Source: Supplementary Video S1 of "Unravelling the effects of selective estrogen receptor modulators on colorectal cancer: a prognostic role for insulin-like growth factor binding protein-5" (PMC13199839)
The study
The authors examine how estrogen and 27-hydroxycholesterol act on human colorectal cancer cell lines, and what estrogen receptor β (ERβ) and the binding protein IGFBP-5 do in proliferation and migration.

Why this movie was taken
It belongs to a wound healing assay. HCT-116 colon cancer cells were seeded in silicone inserts and transfected; the insert was removed after 24 h, leaving a cell-free gap. Two videos cover control and ERβ siRNA cells, from two independent experiments; the caption does not say which condition this file shows. Imaging is label-free digital holography (HoloMonitor), drawn as one tilted 3D surface. The colour bar runs in µm from green (-2.8) through dark red and red to white (18.3). The paper reads green as areas without cell coverage, red as regions of cell proliferation, and white as cell density above the detection threshold. Recording lasts 24 h in 97 frames (about 15 min apart if evenly spaced); no clock is printed. Scale bar 200 µm, in 50 µm divisions.

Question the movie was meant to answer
How do the cells move and cover the open area over 24 h, and does silencing ERβ make any difference?

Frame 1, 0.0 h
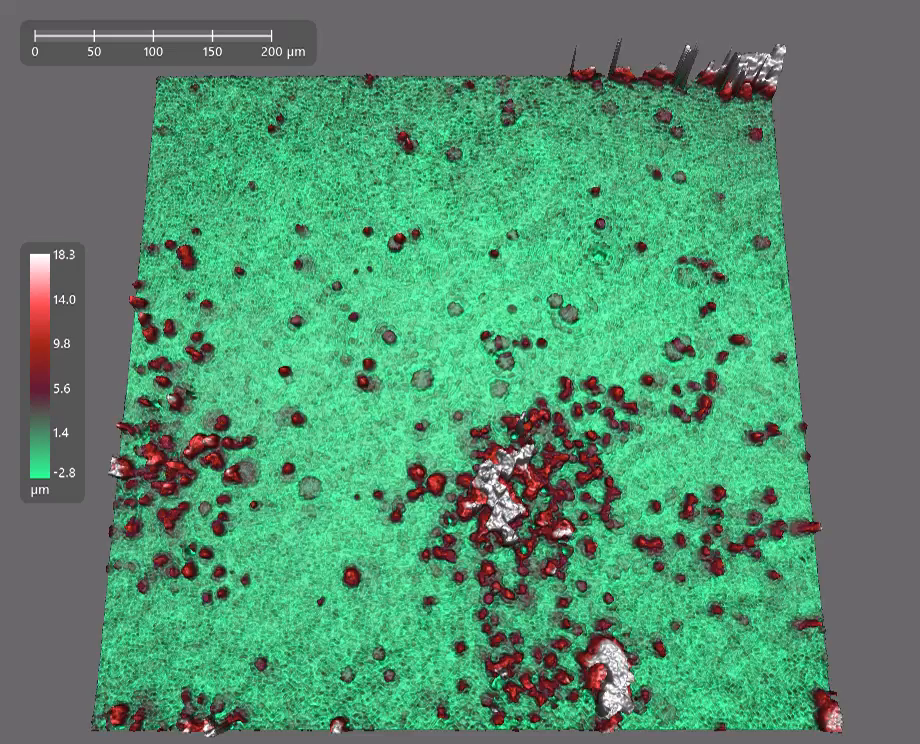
HCT-116 cells are epithelial colon cancer cells that adhere to one another and usually grow as compact islands. In other work they carry activating KRAS and PIK3CA mutations and stabilised β-catenin, which keep growth signalling high. Open space can be filled by cells crawling, by cells spreading, or by division pushing islands outward, so coverage alone will not separate migration from proliferation. ERβ, a nuclear receptor that changes transcription when estrogen or 27-hydroxycholesterol binds, is generally thought to restrain growth in colon cells. The experiment asks whether silencing it alters closure, but this file's condition is not stated.

At the start, the population is sparse and far from a continuous sheet. Most cells are small, compact and about 10 µm across, alone or in short chains, which suggests they are poorly spread, perhaps after transfection and insert removal. Cells gather along the left margin and in a denser cluster right of centre, leaving mostly bare substrate between and behind them, without a straight wound edge. The tallest patches probably mark crowded or piled cells, though phase errors can exaggerate height, as in the spikes at the far edge. Faint, low discs may be thinly spread cells or dying remnants; one frame cannot tell.

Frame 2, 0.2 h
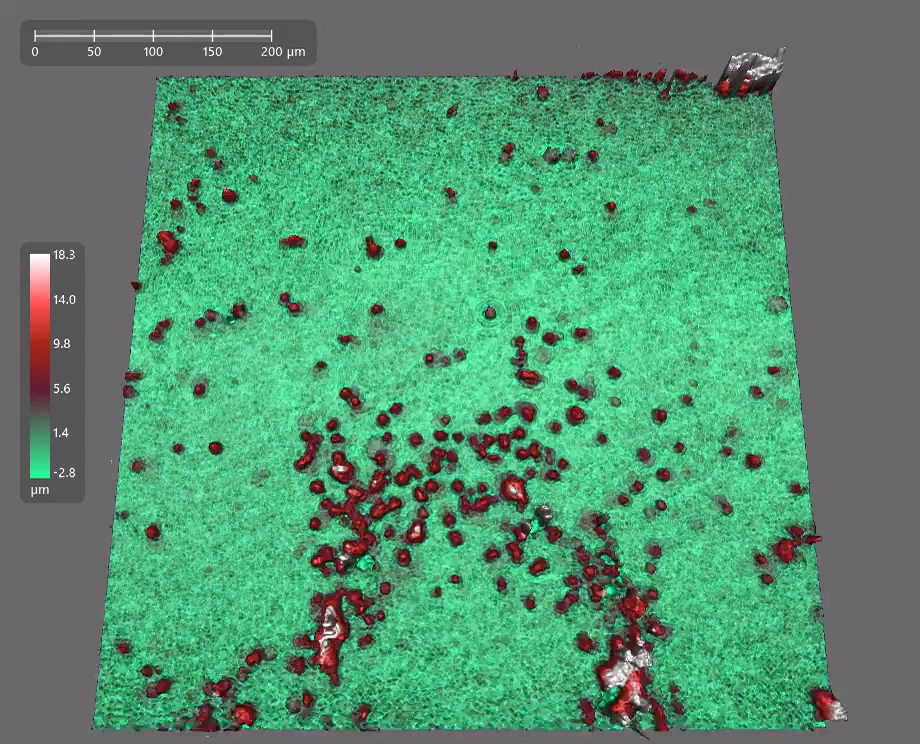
The cells are probably not crawling here; much of the population seems to be carried passively, or the instrument is viewing a different patch of the dish. The dense cluster right of centre is gone, the left-margin group has largely dispersed, and cells now form an arch around bare substrate, with tall clumps at its two feet. That would need displacements of many tens of micrometres in about 15 min, whereas epithelial cancer cells typically crawl at roughly tens of micrometres per hour or less. Division is also far too slow.

The cells remain small and compact, with no obvious broad lamellae, so weak adhesion after insert removal is plausible: rounded cells and clumps could drift in medium currents. A field shift cannot be excluded, although no simple shift obviously matches the two patterns. Neither explanation shows wound closure or an ERβ effect. Most of the low discs have also gone, which makes my earlier suggestion of thinly spread cells less likely; floating, out-of-focus cells or debris fit better.

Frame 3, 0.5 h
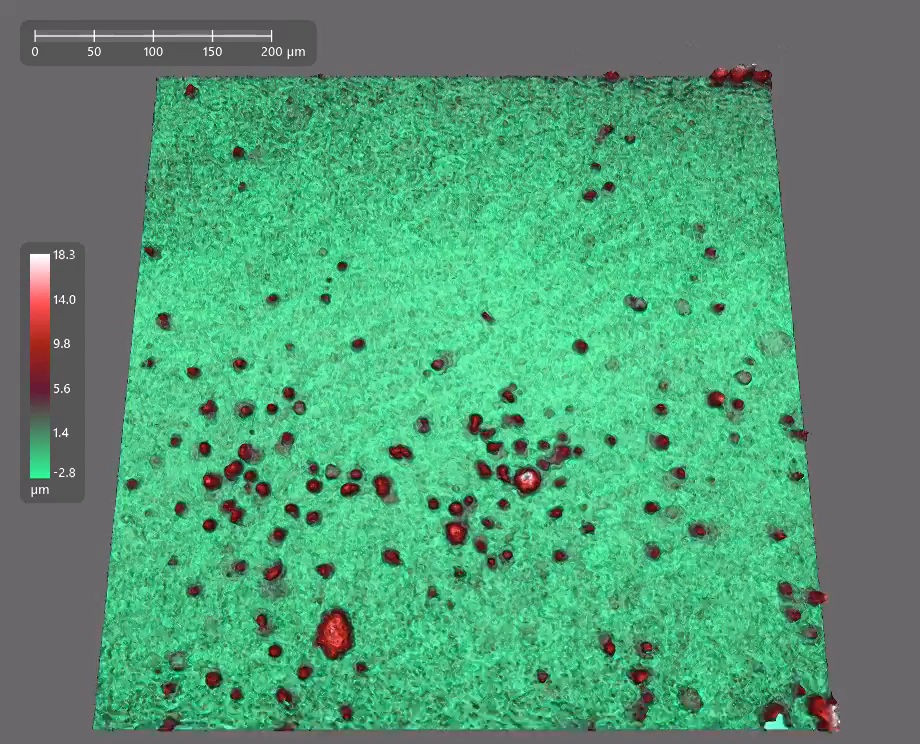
The cells are still being rearranged faster than they could crawl, and the population has become looser instead of closing a gap. Within about 15 min the arch and most of its chains are gone, leaving mainly separate, rounded cells with bare substrate between them. HCT-116 cells joined by mature E-cadherin junctions would not normally scatter this quickly, so those chains were probably loose contacts between poorly attached cells, broken up by flow or handling.

A smooth mass about 30 by 40 µm, too large for one typical cell, now lies near the arch's former left foot, and a tall rounded body lies close to where another stood. If these are the same clumps, firmly held aggregates stayed while looser neighbours were carried off, and the left one became more compact. That would count against a simple field shift, but matching positions could be coincidence, and the tall right-foot clump has gone. The cells show no broad lamellae or directed advance, so nothing here yet bears on ERβ.

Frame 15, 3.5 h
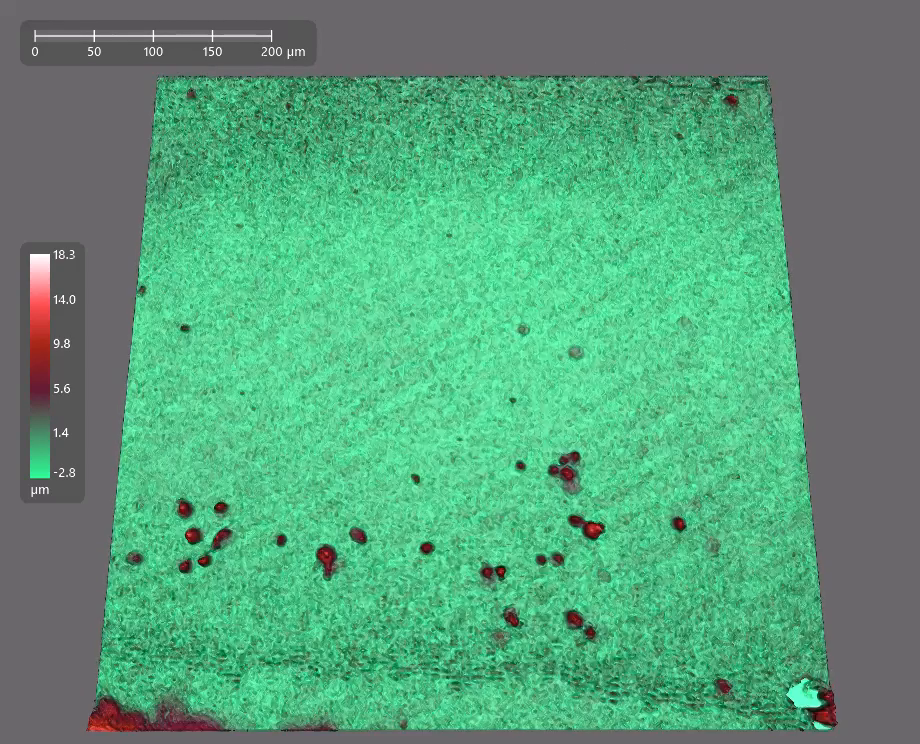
The gap is losing cells rather than filling. Visible cells fall from several hundred to about thirty. The area they cover drops by roughly two thirds in the first half hour and then declines more slowly, though a dense clump sits at the left margin at 1.2 h and is gone by 1.5 h. Most of those left still change position too much between recordings to be followed individually, which fits unattached cells drifting in the medium, then leaving the field or settling elsewhere. Death could explain why they detached, but I see no clear blebbing or fragmentation. Thin spreading is less likely, because no broad, low cells replace the rounded ones.

The large clump has left its place by 0.8 h, so my suggestion that it was firmly held was wrong. Only a tall mass at the near right corner keeps its position throughout, so some material there may be attached. The drifting cells are probably not the migrating population; the attached margins may lie outside this view. A continuous, raised mass grows along the near left edge, mostly from 3.0 h. It could be an attached sheet entering the gap, but edge phase errors can look similar. If it is a sheet, it should persist and advance steadily.

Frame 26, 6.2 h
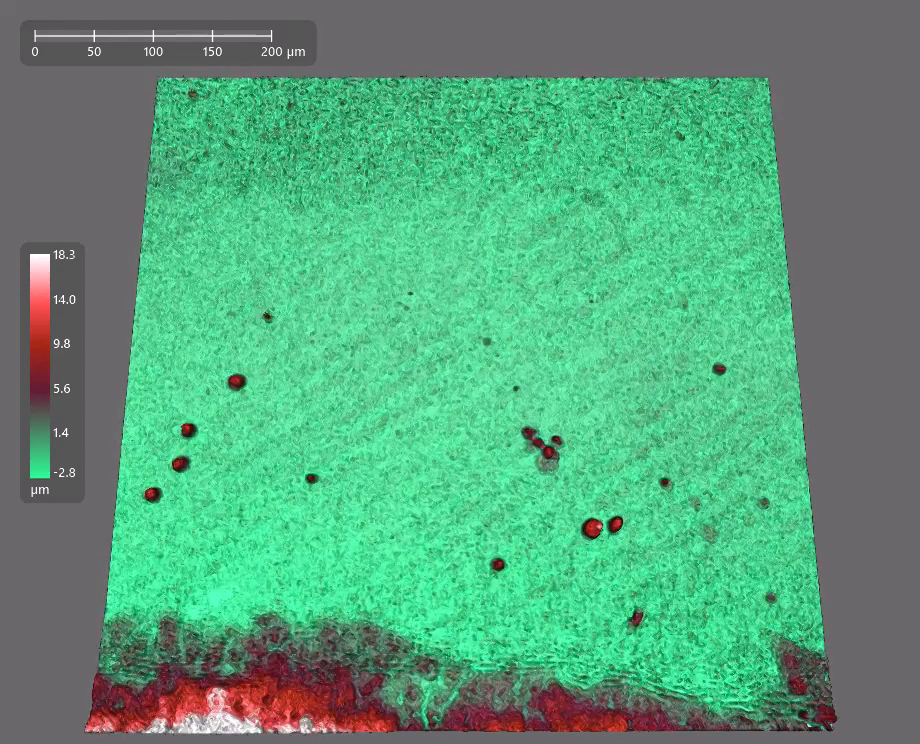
A cohesive population is now moving into the gap: the raised mass along the near left edge has persisted and advanced at every time point, as I said a sheet should. The front has gained roughly 70 µm since 3.5 h, about 25 µm/h, fast but plausible for collective crawling and spreading. It has also widened along most of the near edge. By 5.8–6.2 h its front is lobed and has cell-sized texture, which an edge phase error alone would not explain, though heights right at the border remain unreliable.

The low leading zone and much taller rear suggest that front cells spread on bare substrate while the cells behind stay crowded. HCT-116 cells take roughly 20 h to double elsewhere, so division alone probably does not drive this.

Most loose cells still come and go, but one small cluster and a tall rounded cell right of centre have stayed put, so a few are attached after all. Without a comparison, ERβ's role remains open.

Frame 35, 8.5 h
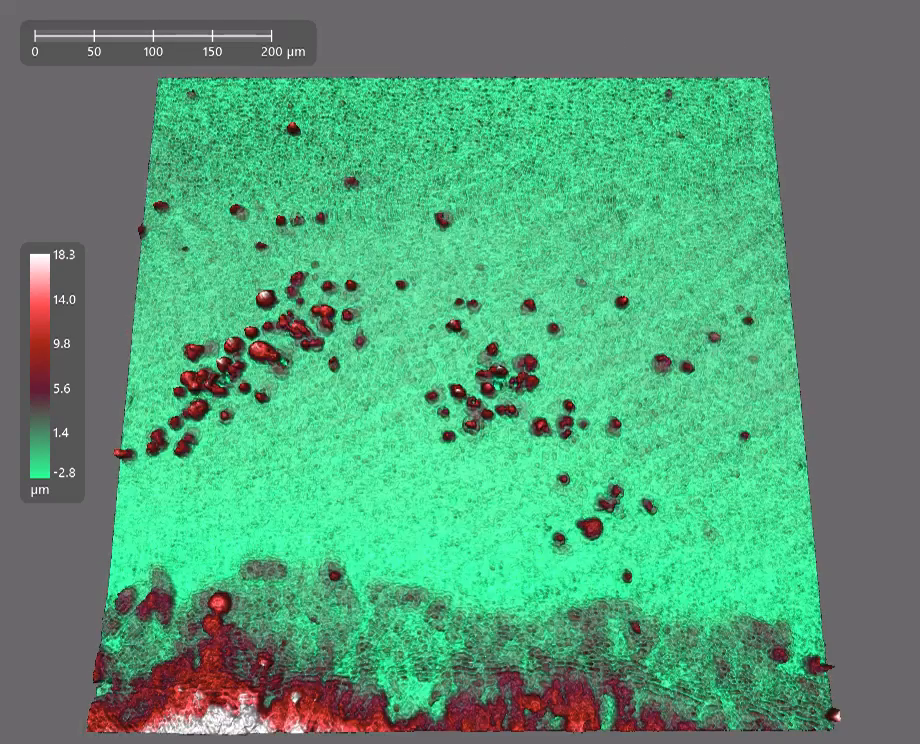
The cohesive sheet keeps advancing as loose cells drift over the gap. The front has gained roughly 35 µm on the left and 55 µm or more right of the middle, about 15–25 µm/h, so the lagging right side is catching up and the edge is straighter. The new margin is thin, and one lobe visible from 7.0 h widens along the front, which fits cells spreading onto bare substrate. Tall, rounded cells on the sheet from 7.0 h could be rounding up for mitosis or have landed from above; I see no clear division.

The loose cells first gather as a group at the left margin by 7.5 h, then stretch into arching bands by 8.5 h. Medium convection could carry them back, so the earlier decline was probably mostly transport out of view rather than death. The tall cell right of centre remains, but the small cluster broke up around 7.0 h, leaving perhaps one cell in place, so it was less firmly attached than I said.

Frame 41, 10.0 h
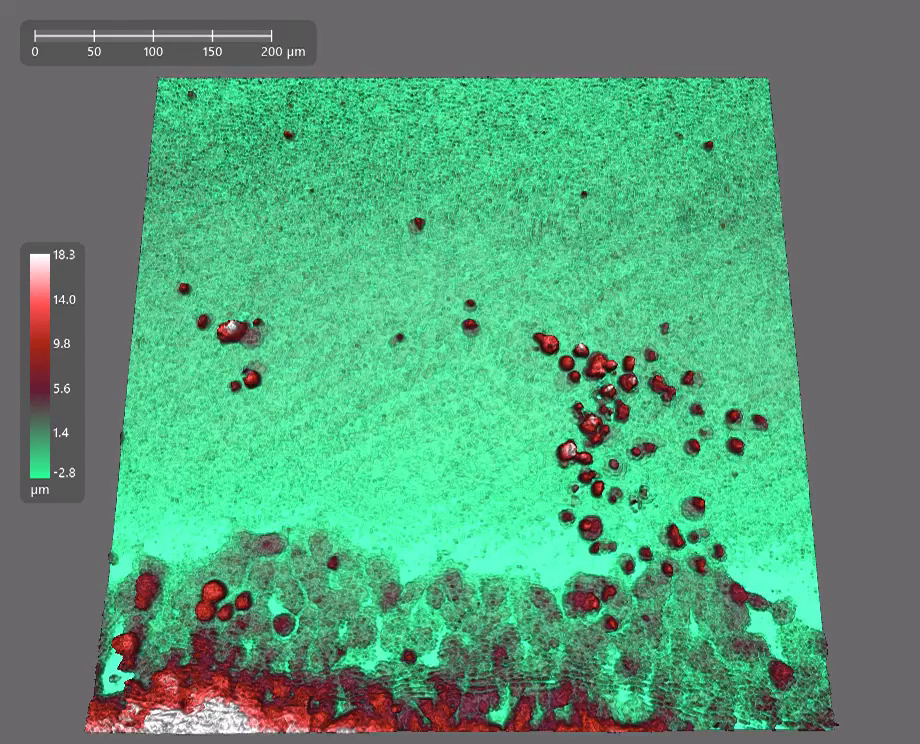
The sheet keeps moving in, but more slowly, with its front gaining roughly 25 µm in 1.5 h, or about 15–20 µm/h. Its cells are broad and low, and narrow gaps open between them behind the margin, which fits spreading onto free substrate faster than the crowded rear can supply cells. Some of this clarity could come from better phase contrast.

The front is also dividing. Near its middle, two neighbouring low cells are tall and round at 9.0 h, matched pairs on the same spots at 9.2 h, and low again by 9.5 h. Mitotic rounding, cytokinesis and respreading explain this far better than drifting cells. In MCF10A cells, Ras activation speeds such respreading (PMC7614879), so the same may hold in KRAS-mutant HCT-116. The rounded cluster on the left has persisted since before 8.5 h, too long for ordinary mitosis, so poorly spread cells resting on the sheet are more likely.

Two bands of loose cells at 8.5 h give way to one group around the stationary tall cell, right of centre, by 10.0 h. Single cells cannot be followed, but the shift is too large for crawling and supports transport by the medium; few clearly join the sheet.

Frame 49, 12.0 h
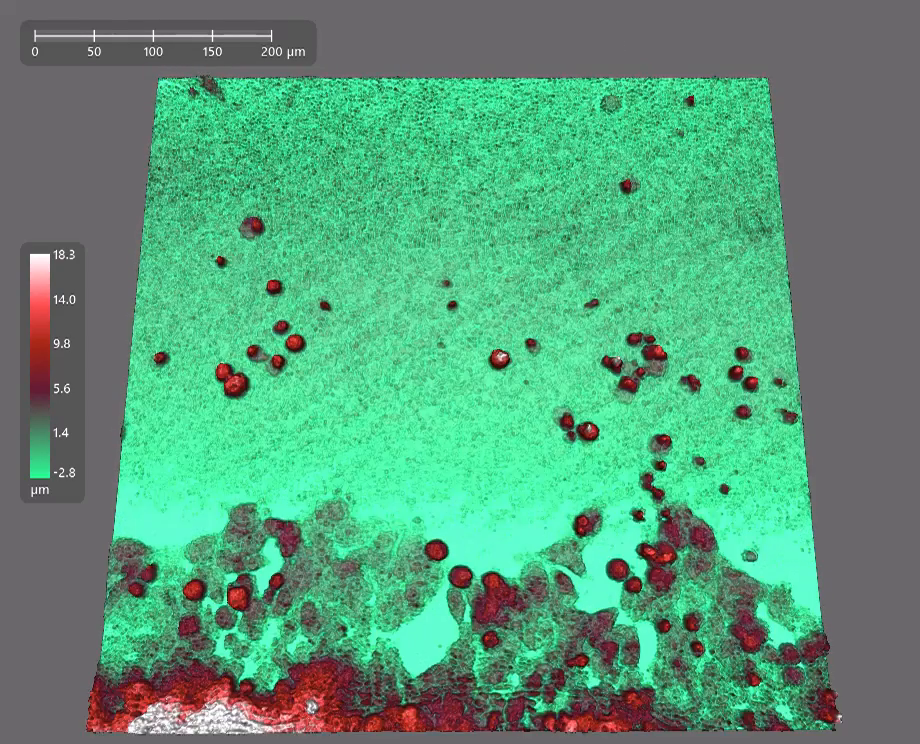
The sheet is being pulled forward unevenly, and its cells are separating as it goes. The right lobe gains about 40–50 µm and the left about 25–30 µm, while the middle barely advances and a bay opens where cells formed a continuous margin. A tall group in the middle moves forward from 10.8 h, roughly 30 µm/h, so cells behind the front also travel. Traction from front cells probably strains weak junctions: the central hole opens from small gaps at 10.8 h to over 50 µm, whereas one to its right narrows after 11.2 h. Front position alone now overstates coverage.

Several of the cells rounding on the sheet are in mitosis. One at the left front is low at 11.0 h, tall and round at 11.2 h and a pair by 11.5 h; one in the middle is low at 11.2 h, round at 11.5 h, a pair at 11.8 h and low again at 12.0 h. Rounding also draws a cell away from its neighbours, so it may add to the gaps.

The fixed cell right of centre has not moved, and a pointed margin cell now nearly reaches it. The loose group lingers nearby until 11.8 h before thinning, so its earlier sweep was not steady through-flow; a local eddy is possible.

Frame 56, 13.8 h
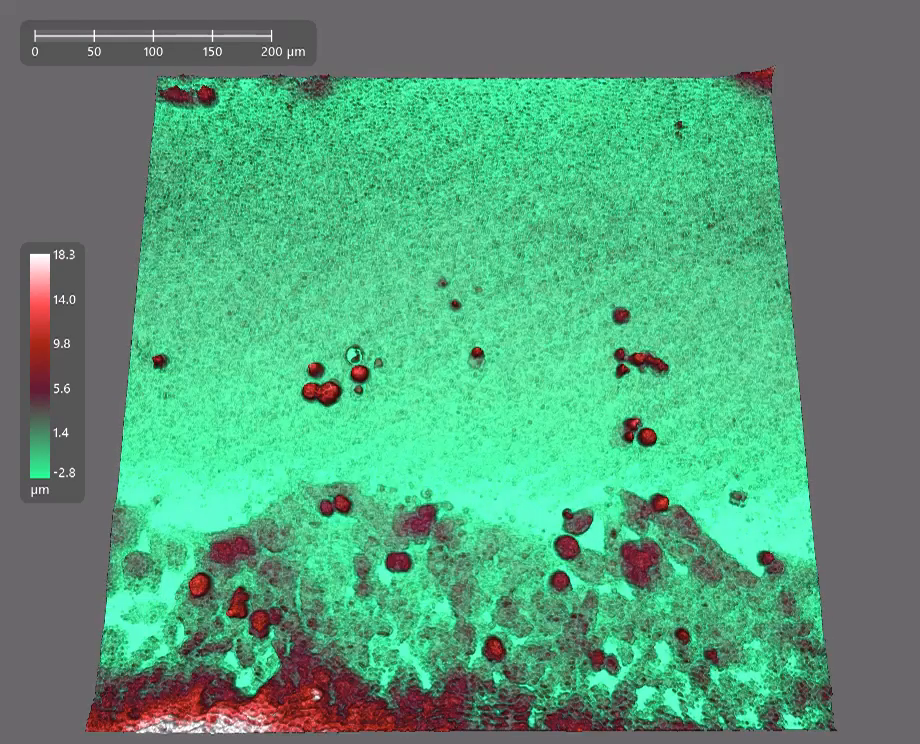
The sheet is now healing its own gaps and pulling level, so the separation I described at 12.0 h was temporary. The central hole stays open to 12.8 h, shrinks sharply by 13.0 h and is only narrow slits by 13.5 h. Cells bridge the mouth of the right bay at 13.0 h and then fill most of the space behind. Broad, low neighbours probably crawl in from the sides, though a contractile ring cannot be excluded. The middle of the front gains roughly 40 µm while the right lobe barely advances, so most new coverage is infilling.

The attached cell right of centre stays in place and is lower and broader by 13.8 h, as the sheet reaches it.

Division continues: behind the left-central front, one rounded cell at 13.2 h is replaced by a smaller pair at 13.5 h, then a flatter pair. A cell at the front is low at 13.2 h, round at 13.5 h and a pair by 13.8 h. Proliferation therefore contributes cells, but this closure is too fast to depend on it.

At the far edge, a few low, cell-shaped bodies come into view and persist, one with a pointed end by 13.0 h. They may be the first cells of the opposite margin.

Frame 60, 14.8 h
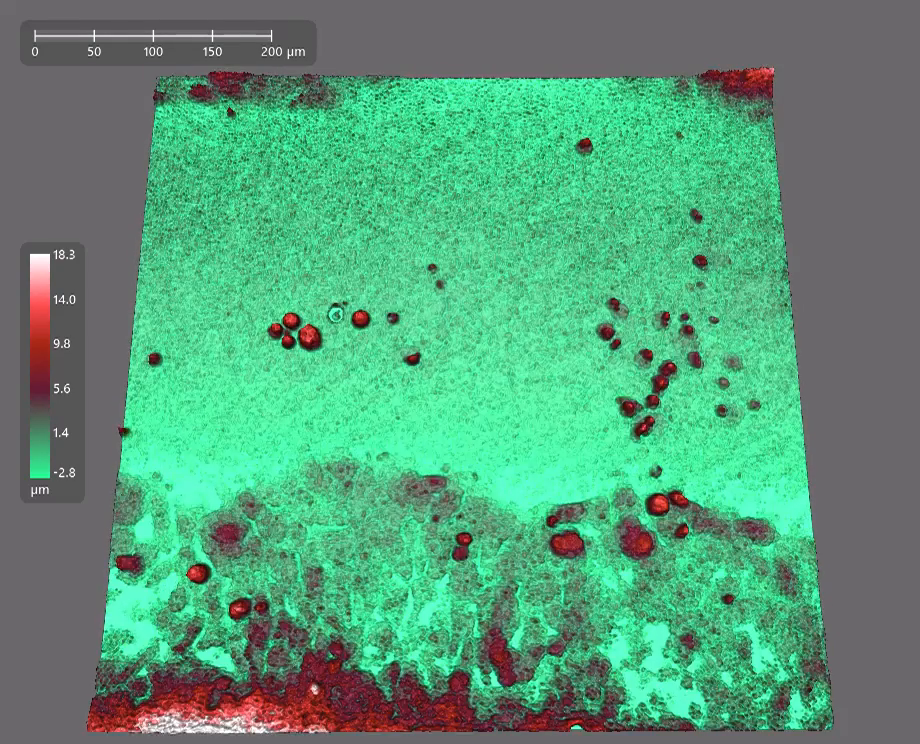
Cells keep dividing inside the advancing sheet, although one apparent division is slow to finish. The front pair from 13.8 h has flattened into the margin by 14.0 h, as new daughters do. Behind it, another rounded body is a joined pair at 14.0 h and low again by 14.2 h. Beside the right bay, a rounded cell stays in place and grows taller until 14.2 h, becomes a dumbbell by 14.5 h and is still a joined pair at 14.8 h. This resembles mitotic rounding and cytokinesis, but it has stayed tall longer than the others. A second pair, at the right margin from 14.2 h, is less certain because loose cells drift past and its members become unequal.

The front gains roughly 20–30 µm on the left and far right, while the right lobe stalls and its bay nearly closes. Behind it, gaps reopen, some elongated along the direction of advance, so the healing was local; leading-cell traction probably still outpaces supply from the crowded rear.

Raised patches spread along the far edge, around the cell-shaped bodies already there. An opposing sheet is now likely, if they keep advancing, though an edge phase error could add to them.

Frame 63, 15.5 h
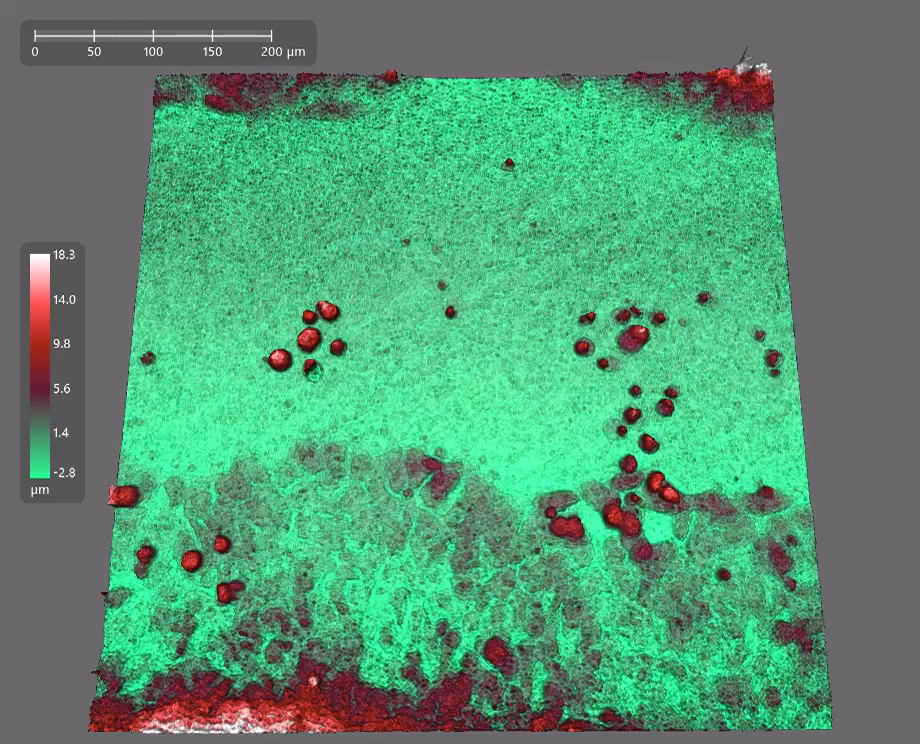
The sheet keeps advancing while tall cells beside the right bay rearrange, and division there is possible but not clear. One candidate comes from a broad, lobed mass that has been raised since 13.5 h. It becomes compact and taller by 15.2 h, about 20 µm nearer the front, and two-lobed by 15.5 h. Rounding and cleavage would fit, but so would clumped cells shifting together. A gap opens on each side of it, probably because compacting cells pull away from weakly joined neighbours. At the margin, a round cell becomes a touching pair by 15.5 h, but a second rounded cell already lay beside it, so contact between the two fits better than division. The earlier dumbbell remains joined and has not respread; slow or failed cytokinesis, or two adhering cells, could explain that.

The front gains roughly 10–15 µm on the left and 20–25 µm at the far right. The rear gaps fade almost everywhere at once at 15.5 h, so a shift in phase background is likelier than sudden healing. The far-edge patches persist and widen mainly along the border, which favours an opposing sheet, though corner spikes show heights there are unreliable.

